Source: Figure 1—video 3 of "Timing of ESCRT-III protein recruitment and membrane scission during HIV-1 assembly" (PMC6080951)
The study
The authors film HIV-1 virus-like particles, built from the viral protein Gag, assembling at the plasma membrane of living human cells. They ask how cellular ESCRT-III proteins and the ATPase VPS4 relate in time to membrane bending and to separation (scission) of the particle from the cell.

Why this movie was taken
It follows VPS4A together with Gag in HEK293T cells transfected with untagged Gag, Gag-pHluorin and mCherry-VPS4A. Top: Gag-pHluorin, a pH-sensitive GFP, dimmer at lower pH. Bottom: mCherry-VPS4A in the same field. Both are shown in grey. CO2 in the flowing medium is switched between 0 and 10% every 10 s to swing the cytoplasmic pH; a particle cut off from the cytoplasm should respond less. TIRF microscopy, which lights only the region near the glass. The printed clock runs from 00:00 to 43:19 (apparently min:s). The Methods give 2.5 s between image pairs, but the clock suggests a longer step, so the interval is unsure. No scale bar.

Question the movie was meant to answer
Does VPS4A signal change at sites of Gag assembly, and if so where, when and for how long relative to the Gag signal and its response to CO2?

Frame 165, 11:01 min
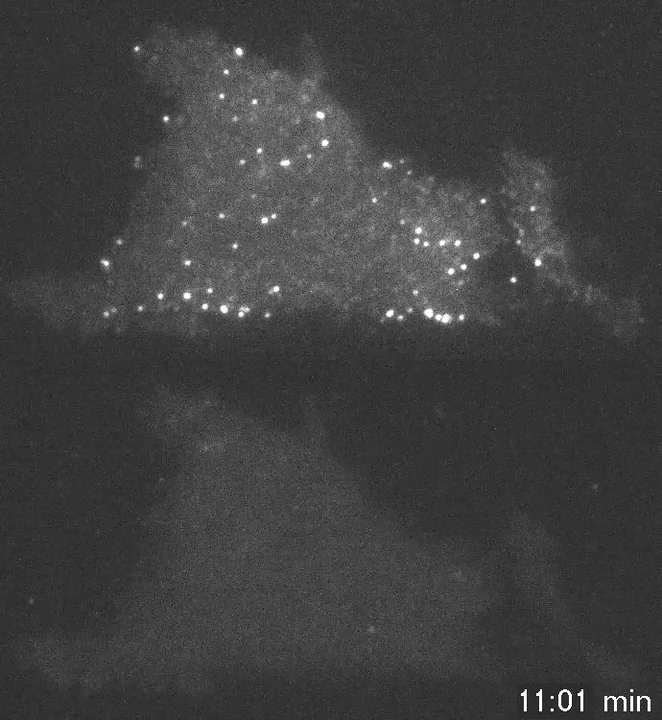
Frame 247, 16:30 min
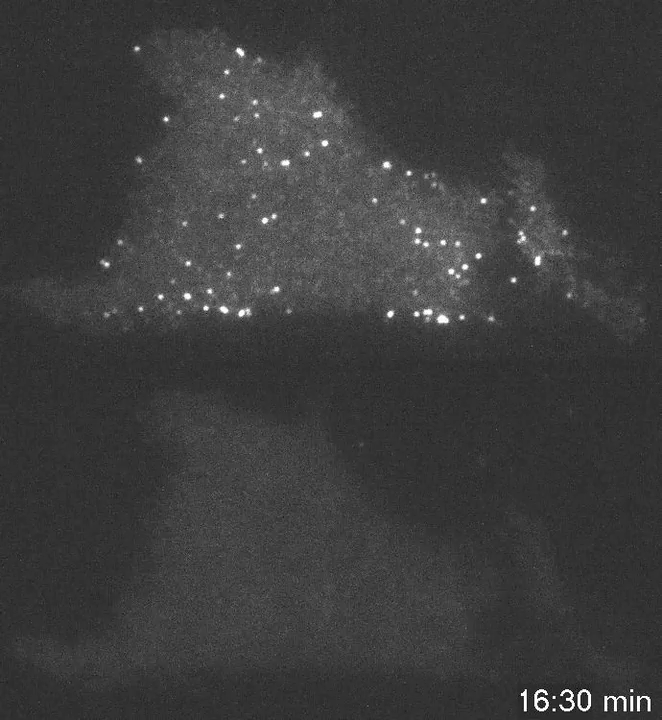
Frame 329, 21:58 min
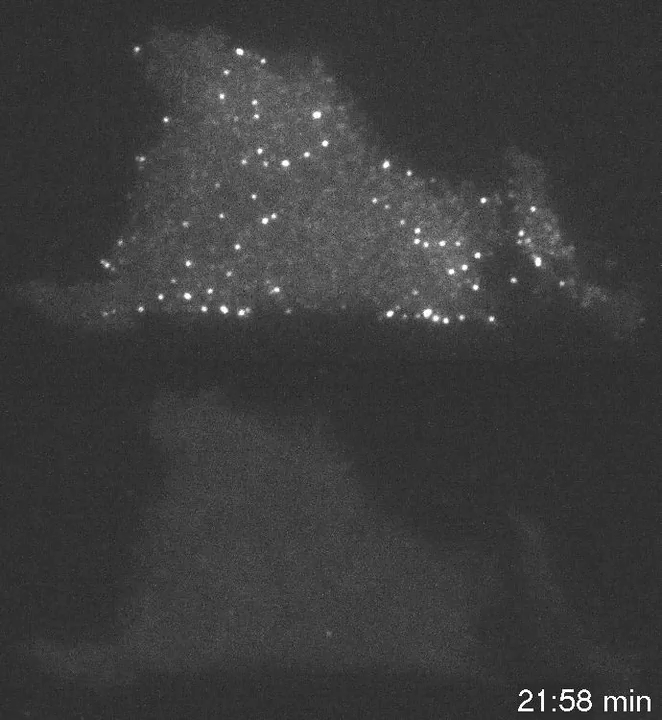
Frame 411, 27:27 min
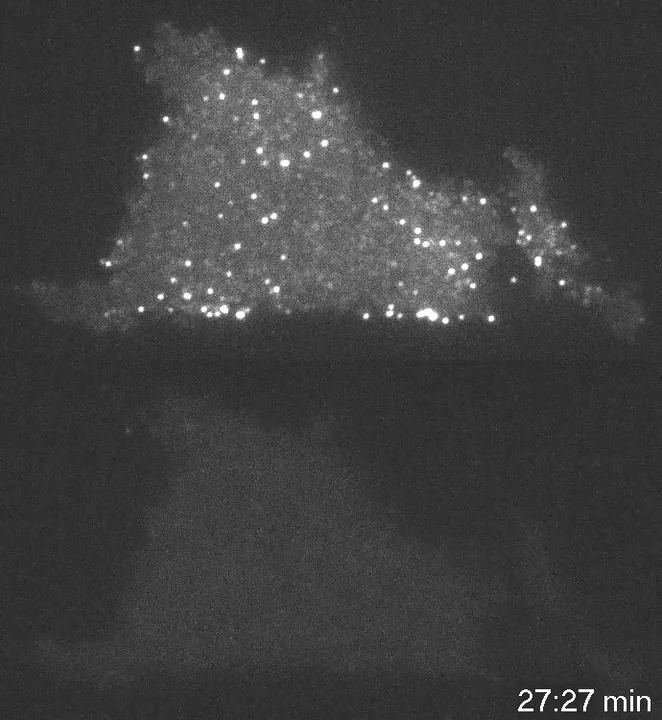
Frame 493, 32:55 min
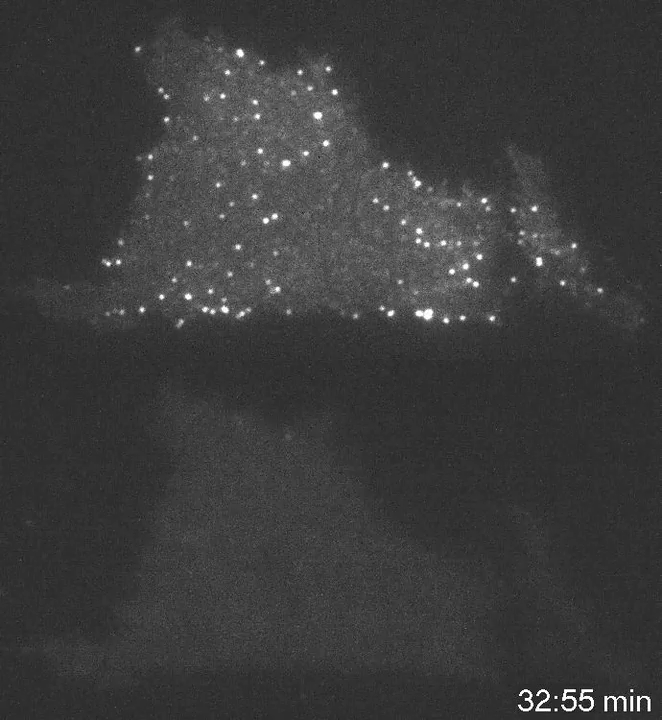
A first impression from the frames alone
VPS4A visits one particle twice, about 17 min apart, and only the second visit precedes loss of pH coupling. Seen (traced in notes): VPS4A appears for under half a minute at about 14:50 while Gag is still rising, and the spot keeps its full CO2 response. At 32:05-32:13 VPS4A returns strongly, and within about 40 s the response falls from about four fifths of the haze's to a third. Known: repeated ESCRT/VPS4 recruitment to one site has been reported. Inference: the first visit was an abortive scission attempt, or ESCRT machinery recruited before the neck could be cut. The bud then stayed open for many minutes after Gag growth slowed, which would make recruitment and cutting separable steps. Chance overlap of the first speck is not excluded.

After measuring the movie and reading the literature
Early VPS4A flash is probably a passing speck
One budding HIV-like particle (1 of 1 traced) shows two VPS4A flashes 17 minutes apart, but the early one is an off-centre, moving speck that the paper already plots without comment, and only the later, stationary one precedes the particle's separation from the cell.

HIV Gag particles grow at the plasma membrane, recruit ESCRT-III and VPS4, and are cut off. The first reader saw VPS4A twice at one particle: during growth, and just before the particle lost its response to cytoplasmic pH.

Two tests that the claim needs could not be completed: absolute registration between channels (about 2 px uncertain), and whether growing particles in general attract early VPS4A. The second failed its own positive control in both movies, so its null is not used.

Both signals are real, 1032 s apart at 4 s per frame (local z 11.2 and 17.7). For 17 minutes after the first, the spot keeps swinging with CO2 like the surrounding haze. After the second, its fractional swing falls from about 0.24 to 0.09 within about 80 s and then to 0.04, while the haze stays at 0.22-0.24. In this one particle the late visit precedes scission, as the paper says VPS4A does.

The early visit is weaker. Figure 1-video 4 is the same particle at full frame rate (r = 0.989). There the late VPS4A spot sits still for five frames, but the early speck moves several pixels between frames while Gag stays put. Simulated static spots of the same brightness are never misplaced by more than 3 px (0 of 120). In the main movie the two VPS4A centroids lie about 4 px apart with errors of 0.1-0.3 px. This partly meets the reader's own refuting condition. Against it, one early frame overlaps the late site (z 6.9).

Chance is a sufficient explanation for one selected case: a speck this bright falls within 6 px of a random cell point in about 1% of 160 s windows, and 54 growing spots were testable. For this named spot alone 1% is small, so an early recruitment is kept at 20%.

The paper already plots it. Figure 1G has an unshaded bump near 160 s and a shaded peak near 1190 s, with scission near 1245 s. Spacing and height ratio match. The video legend gives only the late onset, and Methods exclude events more than 4 min from scission as failed or uncorrelated. Figure 3 reports repeated waves with scission only after the last. The seven VPS4A examples of Figure 2 show no comparable early peak. PMC7551432 reports repeated recruitments about 4 min apart, after assembly.

Conclusion: two flashes, one productive recruitment. The early flash is most probably a passing VPS4A speck. Seen: its timing and motion. Untested: its identity and any contact with the bud. Bead-registered raw data with a CHMP4B label would decide.

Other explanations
1. Real early, non-productive VPS4A recruitment to a half-built bud, perhaps leaving as a moving speck: about 20%. For: overlap in frame 56, coincidence with growth, repeated recruitment known after assembly. Against: 4 px shift and motion, chance rate. No CHMP4B label in this cell.
2. VPS4A on a neighbouring structure (endosome or a second dim Gag site): about 10%. For: the offset. Against: the nearest other Gag maxima at the early visit were very dim and about 10 px away; no endosome marker.
3. Detector noise or compression artefact: under 2%. The signal lasts several frames and appears in both exported movies.
4. The fall in pH response mimicked by focus or bleaching: judged very unlikely. Haze modulation is unchanged and the Gag spot remains visible.

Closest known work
PMC6080951 (opened): the same particle in Fig 1G and video 4, and the rule 'scission only after the final wave' (Fig 3). Left over: the early bump's off-centre position and motion, which the paper does not discuss.
PMC7551432 (opened in passages): repeated ALIX/CHMP4B/VPS4 recruitment on one particle, about 4 ± 3 min apart; first recruitment 1-10 min after assembly; 20% of 40 wild-type particles had about two CHMP4B events. Differs: after assembly, closer together.
PMC4023924 (opened in passages): ALIX arrives at the end of assembly; averages show slight recruitment up to 5 min before the peak. No early discrete VPS4 visit in the passages read.
PMC7473513 (opened in passages): states the consensus that ALIX, CHMP4b and VPS4 come at the end of Gag assembly for one or two minutes.
Jouvenet 2011 and Baumgärtel 2011, cited for multiple rounds, were not found in the searches and not opened.

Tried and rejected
Absolute registration from VPS4A-Gag pair offsets gave no unique peak, static debris failed, and only a cell-edge estimate was usable (dy 357-361, dx 0-2). Automatic scission calls at 58 spots gave no clean set of late VPS4A offsets. The on-spot enrichment test during growth was dropped as evidence because its post-growth positive control failed in the main movie and in Figure 2-video 1. A fixed control ROI in video 4 was itself hit (7.8 z) at the time of the early speck, which led to the motion test. No repeated frames.

